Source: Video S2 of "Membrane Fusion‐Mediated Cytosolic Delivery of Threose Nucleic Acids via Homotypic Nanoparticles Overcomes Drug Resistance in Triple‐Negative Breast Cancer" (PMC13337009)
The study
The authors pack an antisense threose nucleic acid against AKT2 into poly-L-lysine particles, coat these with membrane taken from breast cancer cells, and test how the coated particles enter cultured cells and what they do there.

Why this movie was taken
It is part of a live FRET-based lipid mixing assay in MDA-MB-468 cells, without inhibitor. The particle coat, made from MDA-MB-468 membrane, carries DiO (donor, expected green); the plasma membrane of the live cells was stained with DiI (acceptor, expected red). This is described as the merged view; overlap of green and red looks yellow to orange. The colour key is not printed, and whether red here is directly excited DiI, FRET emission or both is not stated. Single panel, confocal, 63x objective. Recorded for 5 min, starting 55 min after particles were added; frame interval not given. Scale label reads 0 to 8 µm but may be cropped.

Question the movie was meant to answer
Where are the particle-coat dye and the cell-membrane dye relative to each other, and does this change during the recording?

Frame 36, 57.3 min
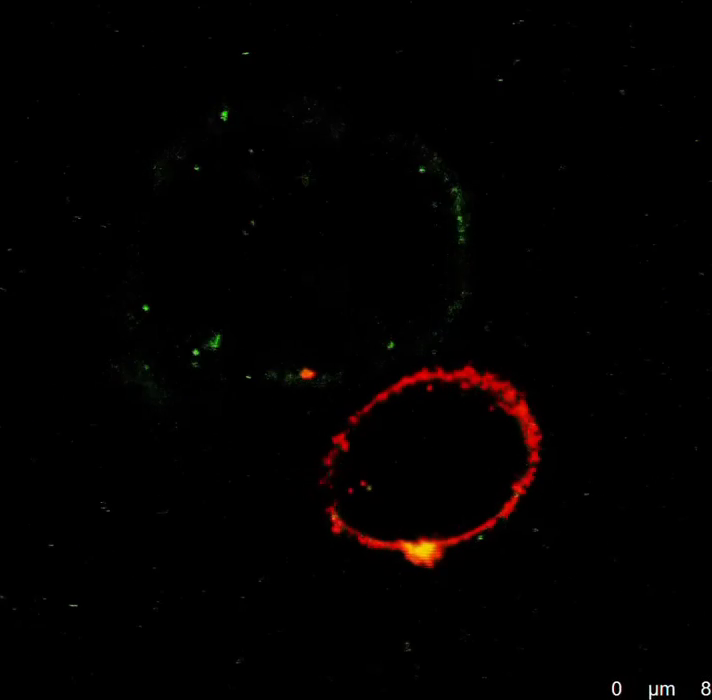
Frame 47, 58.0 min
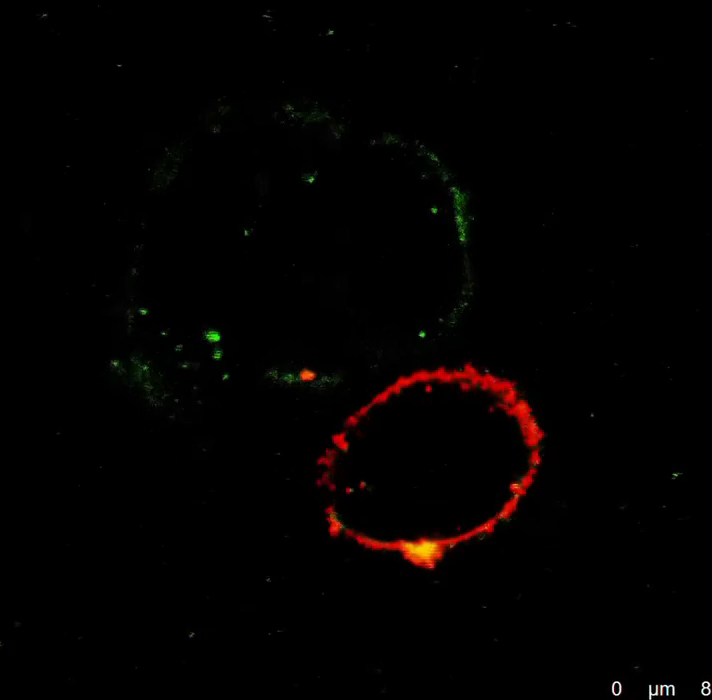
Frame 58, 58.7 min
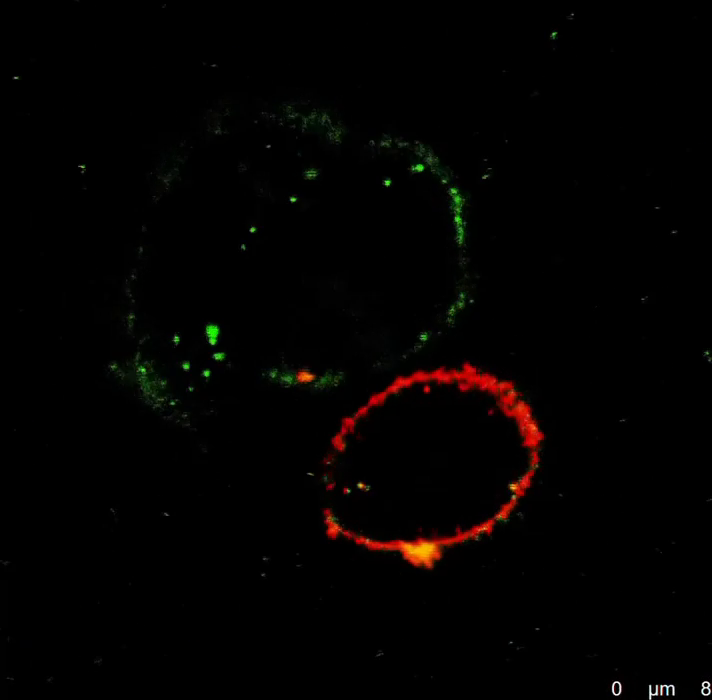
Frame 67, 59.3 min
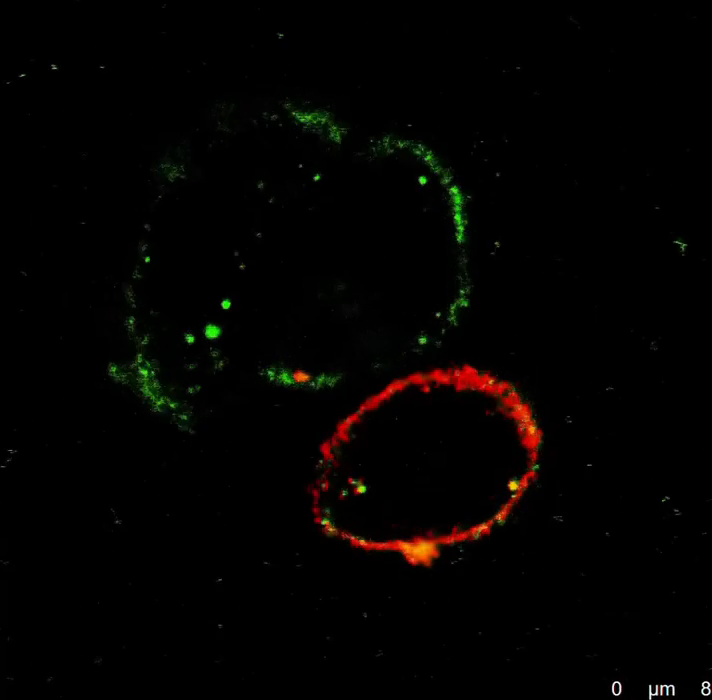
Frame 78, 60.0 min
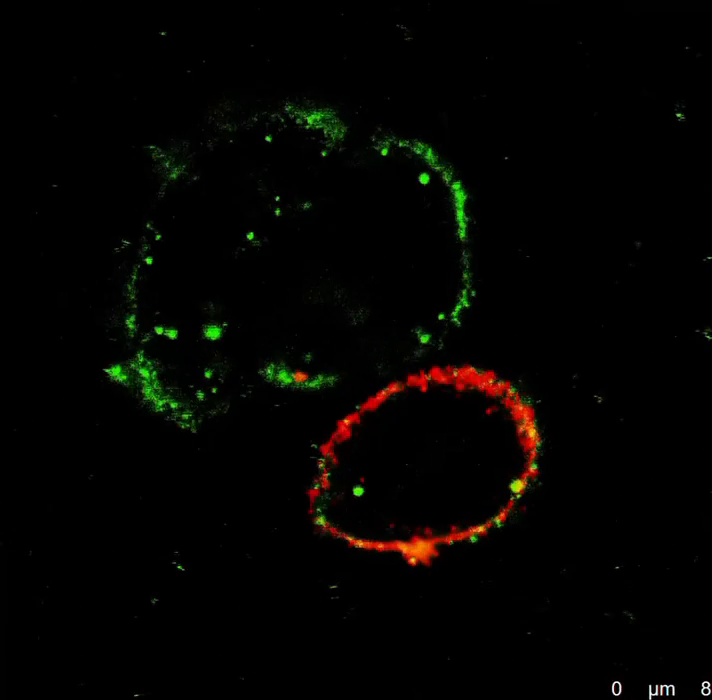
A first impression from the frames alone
Both cells gain coat dye in the same few images, late in a long exposure to particles. Seen: after at least 55 min with particles, the DiI-rich rim carries almost no separate DiO specks until about 58.0 min, then specks dot much of it by 60.0 min. The neighbour's rise, which starts earlier, steepens over the same images. Established: ordinary binding from a fixed particle suspension would not normally be expected to surge in two cells together after an hour. Inference: a shared trigger is likely. It could be slow focus drift toward particle-rich membrane, illumination-driven membrane or dye change, DiI bleaching that unmasks DiO, or particles settling. If light drives it, the scan itself helps create the fusion-like picture.

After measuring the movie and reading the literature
Two neighbouring cells gain coat dye together
In one recording of two neighbouring cancer cells, both gained the dye carried on the particle coat at an accelerating pace over the same few minutes, nearly an hour after the particles were added; the movie does not show what set this off, and a small change of focus or cell shape may have added to it.

The main limit comes first: the tests that would name a trigger (an unscanned field, a laser-dose series, another start time, a z-stack) cannot be run on these files, and there is one untreated field with two measured cells.

In that field both cells, 2 of 2, gain coat dye together. Over nine distinct images rim green rises 9.7-fold in the DiI-rich cell and 15-fold in its neighbour. The rise is at least two-fold from image 4 to 9 in all 44 rim sectors, but strictly steady in only 28. Exponential curves predict the last image better than quadratics. The surge is less sudden than first described: the lower rim already has 25 of its final 52 specks at 58.0 min.

Some evidence counts against a purely biological reading. The neighbour's edge moves outward 9 pixels, mostly in images 3-6, just as the rise begins; the bright aggregate fades; and the red pattern changes over the movie. Focus or shape change probably contributes. It is unlikely to be everything, because later the edge stays within 3 pixels while neighbour green rises 5.6-fold. Specks near the cells also rise from 13 to 25, so added particle supply is possible. Gain change is unlikely. DiI bleaching cannot explain the DiI-poor neighbour, though red does fall late in a few sectors.

The FRET view, apparently the same field, rises late on one of one DiI-rich rim; it is not an independent repeat. In the MbetaCD movie, 4 of 4 cells have no sustained rise. Speck counts go 33 to 27, 45 to 37, 38 to 32 and 28 to 35; the last cell's mean green falls. Treatment, zoom and perhaps dose differ, so this does not isolate light.

What can be inferred is limited. A doubling near one minute cannot have run through 55 earlier minutes, so, if the clock is right, the fast phase began near the start of recording. A common driver fits, but two cells do not prove it. Imaging or handling, and particle supply or timing, are about equally likely.

The paper reports progressive FRET in its text. The supplement was read in full, but the Figure 6 image could not be opened. Fusogenic liposomes are known to stain membranes within minutes of contact. What remains new is small: a long quiet period, then joint acceleration, in one field.

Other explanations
Focus or shape change (20% as main cause). For: the neighbour's right edge moves outward 9 px (roughly 0.8 um), mostly in images 3-6, as the rise begins; the aggregate's green p99 falls 208 to 130; a dim left red sector rises 13 to 75; the bottom-left edge moves about 7 px; red pattern of image 1 against 9 correlates only 0.56. Against: from image 5 to 9 that edge stays within 3 px while neighbour green rises 5.6x; lower-cell mean radius changes by at most 1.3 px; consecutive red patterns correlate 0.86-0.97; total red rises 1.85x against green 9.7x.
Light or handling (30%). For: timing only. Against: 4 of 4 scanned MbetaCD cells show no sustained rise, though treatment, zoom and dose differ.
Particle supply or settling or clock (30%). For: near-medium specks 13 to 25 and far mean green +57%, mainly late; the paper says rise within minutes of contact. Against: far specks change little (14 to 21) compared with 7-fold or more on the rims. Particles outside the plane are unseen.
DiI bleaching unmasking DiO: red rises overall; pixels losing red gain less green (12.8 against 22.3) and rank correlation is +0.16, not negative. Against my rejection: red does fall late in some right-hand sectors (66 to 57, 60 to 51) where green rises, so a local part is possible. It cannot explain the DiI-poor neighbour.
Gain ramp: median peak of free particles 51 to 44 and the aggregate dims; unlikely.

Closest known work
Nearest, opened in passages: PMC6268766. Fusogenic liposomes stain whole plasma membranes during 8 min of confocal recording, starting seconds after vesicles reach the cell. Same: minute-scale, stepwise membrane staining seen live. Differs: starts on contact, other particles. Left as new: only the long quiet period followed by a joint acceleration in 2 of 2 cells in 1 field.
PMC13337009 (source, opened): rising peripheral FRET in the same field; the paired DiO acceleration is not described in the text read.
PMC8911762 (opened in passages): sedimenting nanorod agglomerates raise uptake; no minute-scale surge.
PMC8323123 (opened in passages): photosensitiser plus 405 nm or UV light changes synthetic bilayers in seconds to minutes; no cells or coated particles, so only a precedent for light acting this fast.
PMC12942628 and PMC11567556: abstract openings only (light-controlled vesicle fusion; imaging phototoxicity).

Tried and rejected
97 frames as 97 time points: only 9 distinct images. Outline area: unusable, rim broken in images 1-3; replaced by sector radii and edge tracking. Gain ramp and whole-rim bleach unmasking: not supported. Time-matching S1 to S2: alignment r only 0.56, no clear match, so their clocks are not tied; FRET correlated more with red (0.44) than green (0.25) in the last frame. S3 memory failure was rerun on sampled frames. My first draft called the medium flat and the neighbour edge steady; near specks almost double and the edge moves 9 px, so both statements are withdrawn. Eight searches returned no title or opening describing this surge.

